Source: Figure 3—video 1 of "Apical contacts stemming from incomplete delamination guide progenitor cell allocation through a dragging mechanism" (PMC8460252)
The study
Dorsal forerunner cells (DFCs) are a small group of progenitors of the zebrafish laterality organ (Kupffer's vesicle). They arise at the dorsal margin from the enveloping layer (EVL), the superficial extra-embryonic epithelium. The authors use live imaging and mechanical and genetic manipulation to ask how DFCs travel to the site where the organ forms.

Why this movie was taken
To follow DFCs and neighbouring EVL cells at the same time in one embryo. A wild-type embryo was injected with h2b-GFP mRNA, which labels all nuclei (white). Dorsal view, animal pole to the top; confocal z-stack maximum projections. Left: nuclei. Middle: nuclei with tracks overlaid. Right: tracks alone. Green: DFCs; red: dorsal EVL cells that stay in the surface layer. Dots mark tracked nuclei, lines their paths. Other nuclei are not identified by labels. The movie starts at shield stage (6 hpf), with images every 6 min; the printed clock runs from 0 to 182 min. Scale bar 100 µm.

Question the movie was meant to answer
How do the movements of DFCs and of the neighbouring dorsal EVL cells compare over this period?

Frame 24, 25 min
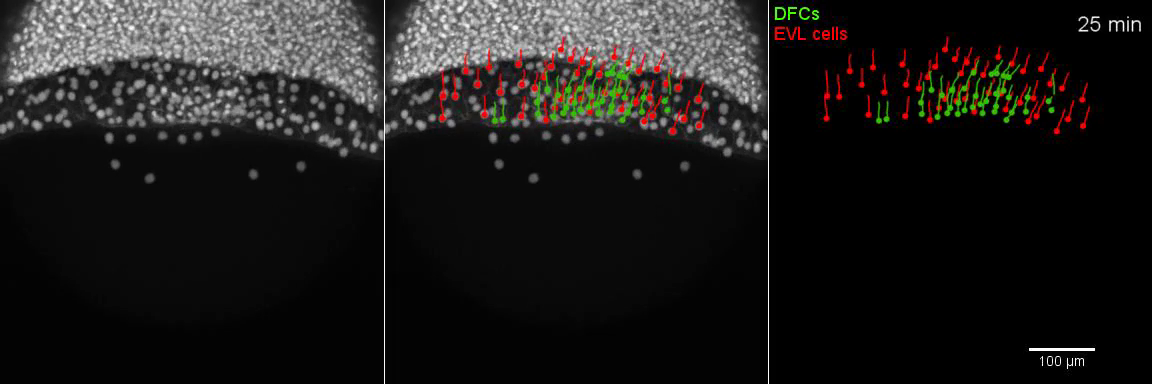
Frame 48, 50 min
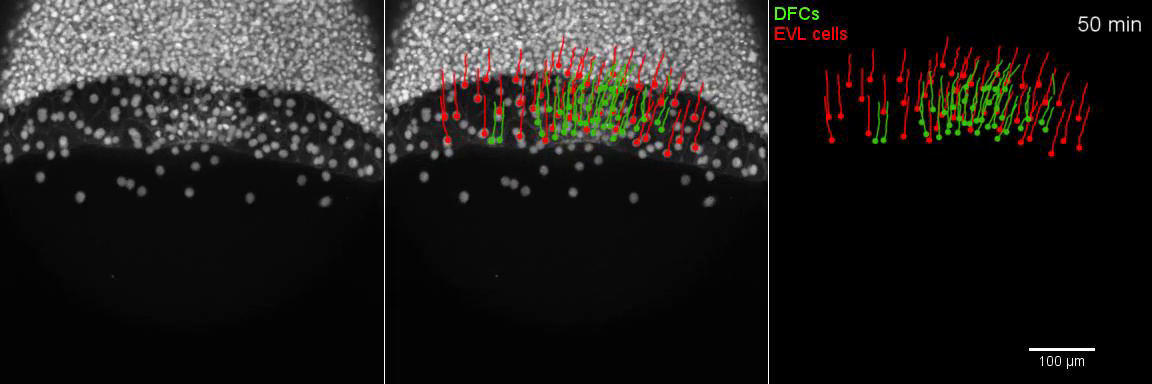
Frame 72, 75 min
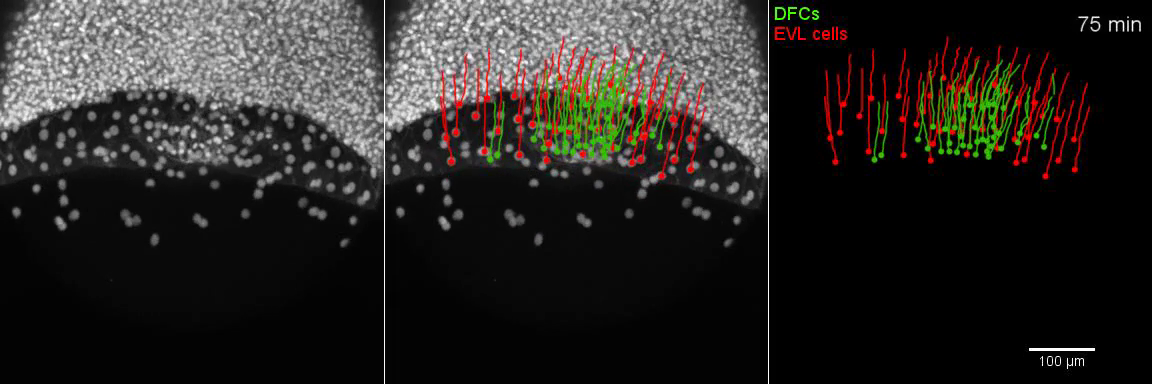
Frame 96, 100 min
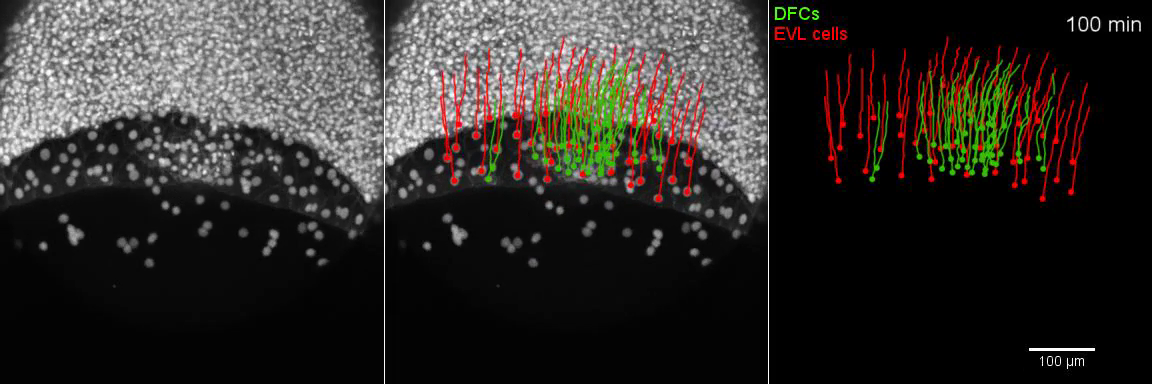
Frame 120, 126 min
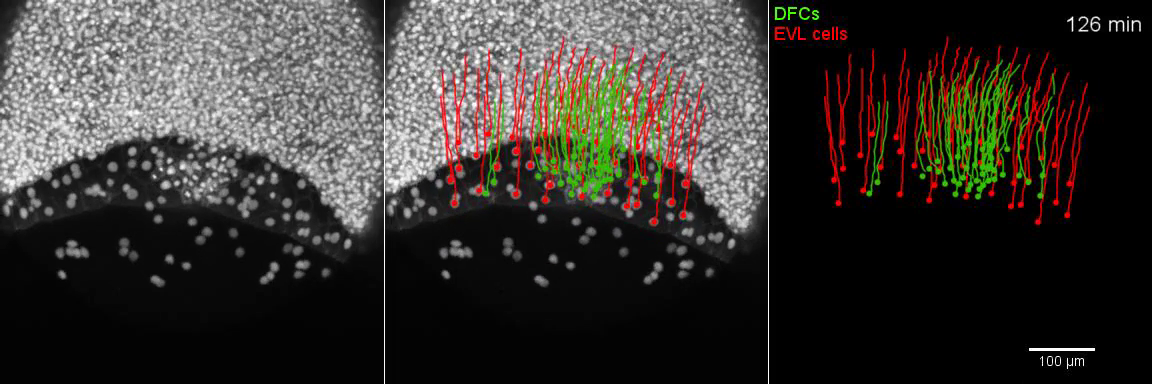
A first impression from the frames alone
A bright edge in front of the DFCs peels away from the EVL margin as the DFC lag appears. Up to about 56 min a faintly brighter strip lies along the EVL margin only where DFCs abut it. Between about 63 and 94 min this strip becomes oblique, running along the front of the DFC group while the margin moves ahead and leaves a dark wedge. The timing matches the slack in Note 3. If the strip is membrane-rich or cytoplasm-rich DFC apical material, the DFCs may be losing direct contact with the margin or syncytium and passing to a tether on EVL cells behind it. That would be a change of attachment rather than simple elastic give. The strip's identity is inferred, because only nuclei are labelled and the faint signal may be unbound H2B-GFP in cytoplasm.

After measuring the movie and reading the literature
Front cells keep edge contact as flank lifts
In one zebrafish embryo, the bright front rim of the cells that will form the left-right organ lifts away from the advancing tissue edge on one flank, while its middle stays within 15 micrometres of the edge; this fits the pulling and gradual release the source paper describes, but contacts are not labelled here.

What cannot be settled comes first: only nuclei are labelled in this embryo, so no contact can be seen to hold, break or move.

Dorsal forerunner cells leave the surface epithelium by shrinking their outer faces, and stay hooked for hours to the epithelium and yolk syncytium by small apical contacts. The first reader saw a faint bright edge ahead of the cluster peel from the advancing margin at 63-94 min and suggested that the cells were moving their hold to epithelial cells behind the margin.

The edge is there and is brighter than lateral epithelium, although a weaker marginal line also appears to the side in some settings. A wedge opens on the left flank, beside the separate pair. Over 16 measurement settings the outer flank sector goes from 14 um behind the margin at frames 36-48 to 28-33 um at frames 66-78, and the next sector follows by frame 102. That timing partly supports the first reader and replaces my earlier, less robust estimate. Flank values are noisy where nuclei crowd the margin. The edge does not peel as a whole: the centre stays within 15 um of the margin in 21 of 21 time points to frame 120. The gap from cluster centre to margin grows throughout, at 0.20, 0.31 and 0.50 um/min in successive periods, without a step.

Other material labels the contacts, in other embryos. In the F-actin movie, the one close match among five opened, the cluster has the same oblique flank and wedge, with bright attachments still on the margin in the centre. At 75% epiboly, epithelial actin converges on one margin point beneath the cluster. In the ZO-1 movie, knots remain on the margin while neighbouring epithelial cells bulge ahead. One of two labelled attached single cells lets go and falls behind, with no new hold visible. Attachments behind the margin do exist, some along the cluster's sides, and individual contacts were not tracked, so a switch of hold on the flank is not excluded.

The simplest account is that the cluster rounds up and its flank is no longer held, while the centre stays close to the margin, probably hooked. Both the cause and the identity of the edge are inferred.

The source paper reports this process: focal attachments, staggered release, compaction and late detachment. It does not mention the wedge in this movie. Searches found papers on cluster cohesion, not a change of attachment. What remains open is whether contacts are lost in order from flank to centre. The finding is partly real, ordinary in meaning, and scored low.

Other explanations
1. Switch of hold from the margin to EVL cells behind it: about 10%, not excluded on the flank. For: submarginal DFC-EVL attachments exist, some along the cluster's sides at 75% epiboly; timing of the main flank lift roughly fits. Against: the centre does not leave the margin (21 of 21); the paper derives submarginal attachments from cells that delaminate behind the margin; in fig4-video3 the one labelled cell of two that let go fell back with no new hold visible. I did not track individual ZO-1 contacts, so transfer was not formally tested.
2. Flank cells simply losing margin contacts, versus passive rounding of cells never attached there: both are inside the best explanation and cannot be separated here. Fig 8J marks two attachment losses in one small lateral cluster.
3. Fold or bulge of the EVL margin, or YSL rim: about 5%. For: scalloped margin in fig1-video2; a weak line at lateral margin without the main cluster. Against: the rim follows the cluster outline.
4. Projection, compression or nuclear-blur artefact for the whole wedge: about 5%. For: lossy maximum projections, noisy flank sectors. Against: smooth change over unique images, wedge visible by eye. About 5% is left for causes not considered.

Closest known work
Nearest: PMC8460252 (source, opened). Same: stage, geometry, attachments, staggered detachment, compaction, with direct ZO-1 and F-actin labels. Differs: does not describe a one-sided wedge in the H2B movie, a flank-to-centre order of release, or a switch from margin to EVL tethers.
PMC4958335 (Eph/ephrin boundary of the DFC cluster; passages opened). Same: DFCs stay at the leading margin as a cohesive group. Differs: concerns cluster boundary and escape, not apical hold on the margin.
PMC4423447 (cell collectivity in the Kupffer's vesicle cluster) and PMC11374761 (Cdon and DFC clustering): abstract openings only, not opened.
Oteiza 2008 and Ablooglu 2010 are known only through the source paper's citations.
Left as new: only the timing and one-sidedness of the flank lift in this one embryo.

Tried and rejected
Per-column brightness thresholds were captured by yolk syncytial nuclei and replaced by a robust margin fit after removing nuclei; that fit failed at frame 60 and drifts on the right, so right-flank gaps were dropped. My first timing (lift at frames 18-24) was not robust: with 16 settings the main lift at x 150-165 is at frames 48-72, so I withdrew the claim that the first reader's timing fails. My first statement that the rim is absent in the left control is also narrowed: part of that sector contains the DFC pair and a weak marginal line is found in some settings. Narrow-bin flank values in a check are noisy. The fig1-video1 gap measure merges clusters and hits the search limit late; used only qualitatively. One literature search returned nothing relevant.

